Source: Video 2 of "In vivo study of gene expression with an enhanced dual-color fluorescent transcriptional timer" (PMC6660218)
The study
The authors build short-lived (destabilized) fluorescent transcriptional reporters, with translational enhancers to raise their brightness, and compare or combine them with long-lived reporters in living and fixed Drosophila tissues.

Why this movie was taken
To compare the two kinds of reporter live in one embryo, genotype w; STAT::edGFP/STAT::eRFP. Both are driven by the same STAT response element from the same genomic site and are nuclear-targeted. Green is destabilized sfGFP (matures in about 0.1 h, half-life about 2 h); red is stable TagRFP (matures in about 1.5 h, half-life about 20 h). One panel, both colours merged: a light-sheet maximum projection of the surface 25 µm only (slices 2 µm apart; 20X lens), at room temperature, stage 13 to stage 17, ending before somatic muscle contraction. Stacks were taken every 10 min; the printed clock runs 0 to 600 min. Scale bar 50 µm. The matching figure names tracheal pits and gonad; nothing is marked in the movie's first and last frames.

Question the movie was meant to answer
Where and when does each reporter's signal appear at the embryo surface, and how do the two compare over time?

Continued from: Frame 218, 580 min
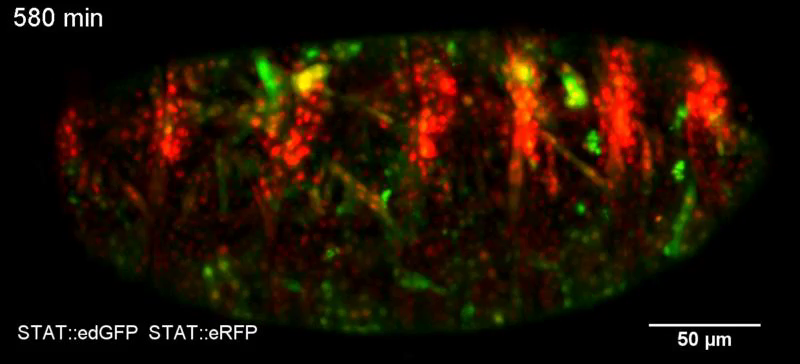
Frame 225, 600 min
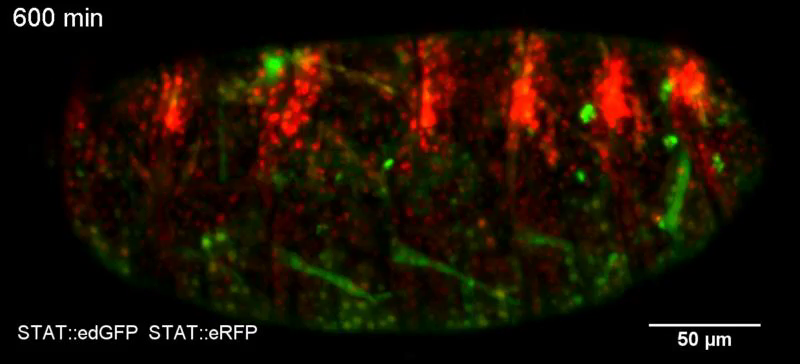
The embryo's tissues roll or twist dorsally again, changing which STAT-responsive cells lie in the imaged layer. The whole flank moves about 12–14 µm, and speckled clusters beside the eighth and terminal groups move with it and with the ventral strand near the tail end, so this is mostly carriage by tissue rather than haemocyte migration. The body left from the putative gonad's ring vanishes within 20 min, far faster than edGFP decay, so its final STAT state cannot be read.

The rods behind the fifth and seventh groups fade, while two long oblique rods and a fainter third stand out ventrally. Two of these were glimpsed in the same roll position at 560 min, so they come and go with the tissue. Their segmental repeat fits ventral muscle fibres. They carry mainly edGFP with little eRFP, suggesting more recent STAT output than in the lateral rods, although depth may affect the comparison.

The epidermal groups end with abundant eRFP and little edGFP. Starting from the reverse, the same STAT element thus leaves two readouts: edGFP follows recent output, while eRFP builds up gradually over hours and preserves its history.

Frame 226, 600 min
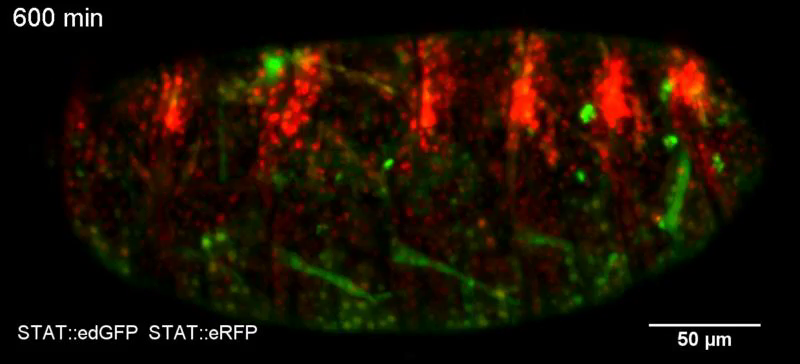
The embryo shows no change here: the clock still reads 600 min and every STAT-responsive cell keeps its place and signal, so this is the same time point held and no biological time has passed. It says nothing about whether STAT output has stabilised.

The end state therefore stands. The epidermal groups retain abundant stable eRFP with little edGFP, as expected where STAT transcription has fallen since the early stages. The ventral rods and the thick terminal strand remain edGFP-rich, so their STAT output was probably more recent, within the last few edGFP half-lives. The terminal strand carries smooth edGFP along its length with only a few mixed-signal spots. That would suit a multinucleate muscle fibre with some edGFP outside its nuclei, but a spiracle-associated structure is not excluded. The putative gonad remains out of view, so its final STAT state is still unknown.

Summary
Upd ligands activate JAK/STAT, and Stat92E then drives both reporters from the same element. edGFP follows recent transcription, while stable eRFP accumulates as a record. At 0 min, segmental flank clusters, probably tracheal pits and their surroundings, carry edGFP almost alone, and they brighten to 80 min and beyond. eRFP rises in them gradually from the first hour and is plain by 120–140 min; thin eRFP-rich caps flank the clusters dorsally and dominate there by 240 min. From about 260 min, edGFP-positive rods, probably muscle fibres, a grainy band linking mid-body groups, perhaps dorsal trunk, and rounded, possibly mobile cells stand out. At 340–360 min, as the flank slides ventrally, an edGFP-rich ring comes into view between the seventh and eighth groups, possibly the gonad. From about 300 to 500 min the segmental groups lose edGFP and become eRFP-rich, earlier in anterior groups. The ring stays bright longer but fades from 360 min onward. Late tissue rolling moves the ring and rods in and out of the imaged layer, so their abrupt losses at 560 and 600 min are not shutdown.

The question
The movie answers this partly: clearly for the segmental groups, less so elsewhere. There, edGFP is present at 0 min, while the eRFP-to-edGFP ratio climbs without a sharp onset: about 0.25 at 0 min, 0.32 at 80, 0.39 at 140 and 0.55 at 240 on the display scale. In several anterior and mid-body groups eRFP passes edGFP around 300–360 min, and in posterior ones around 420–460. These are display values and both signals later saturate, so the crossing times are approximate; the full lag is unknown because edGFP was already on when recording began. The ring is mainly edGFP at 360–460 min, indicating fairly recent output, but its final state is unseen. Epidermal stripes show eRFP with little edGFP from the first 20 min. The tracheal cells and gonad are unmarked; the companion mid-section movie shows a deeper hollow edGFP-lined ring at a similar level along the body, so a gut loop is a real alternative. The projection and rolling confuse new expression with arrival. By the printed bar this embryo is only about 325 µm long, against 400–600 µm for eggs of this species group (PMC9992389), so distances in these notes are probably underestimates.

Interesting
1. Oblique rods repeated by segment carry edGFP from about 280–300 min. The lateral set turns mixed by 500 min; a separate, more ventral set, still mainly edGFP, is visible at 560 and 600 min. STAT may act in developing muscle, or these could be tracheal branches. Muscle is likely, but my confidence is moderate. Their smooth signal suggests some reporter lies outside nuclei. Test with Mef2 or myosin staining, a tracheal marker, and a reporter with mutated Stat92E sites.

2. Ventral epidermal stripes hold eRFP with little edGFP from the first 20 min, and their level barely changes between 80 and 280 min while cluster eRFP roughly doubles. This fits a STAT pulse before or around stage 13 kept by stable eRFP. My confidence is moderate, since weak ongoing transcription could balance slow loss, and autofluorescence may contribute. Test by imaging from earlier stages, with a reporter-free control, and by in situ hybridisation for reporter RNA.

3. The eRFP-rich caps dorsal to the clusters have little edGFP throughout, so they are not clusters seen switching off. They may belong to the same early stripes, with the later STAT domain restricted to the cluster between. My confidence is low, because cells move and change depth. Test by tracking nuclei through full-depth stacks, measuring edGFP/eRFP ratios, and staining for upd RNA.

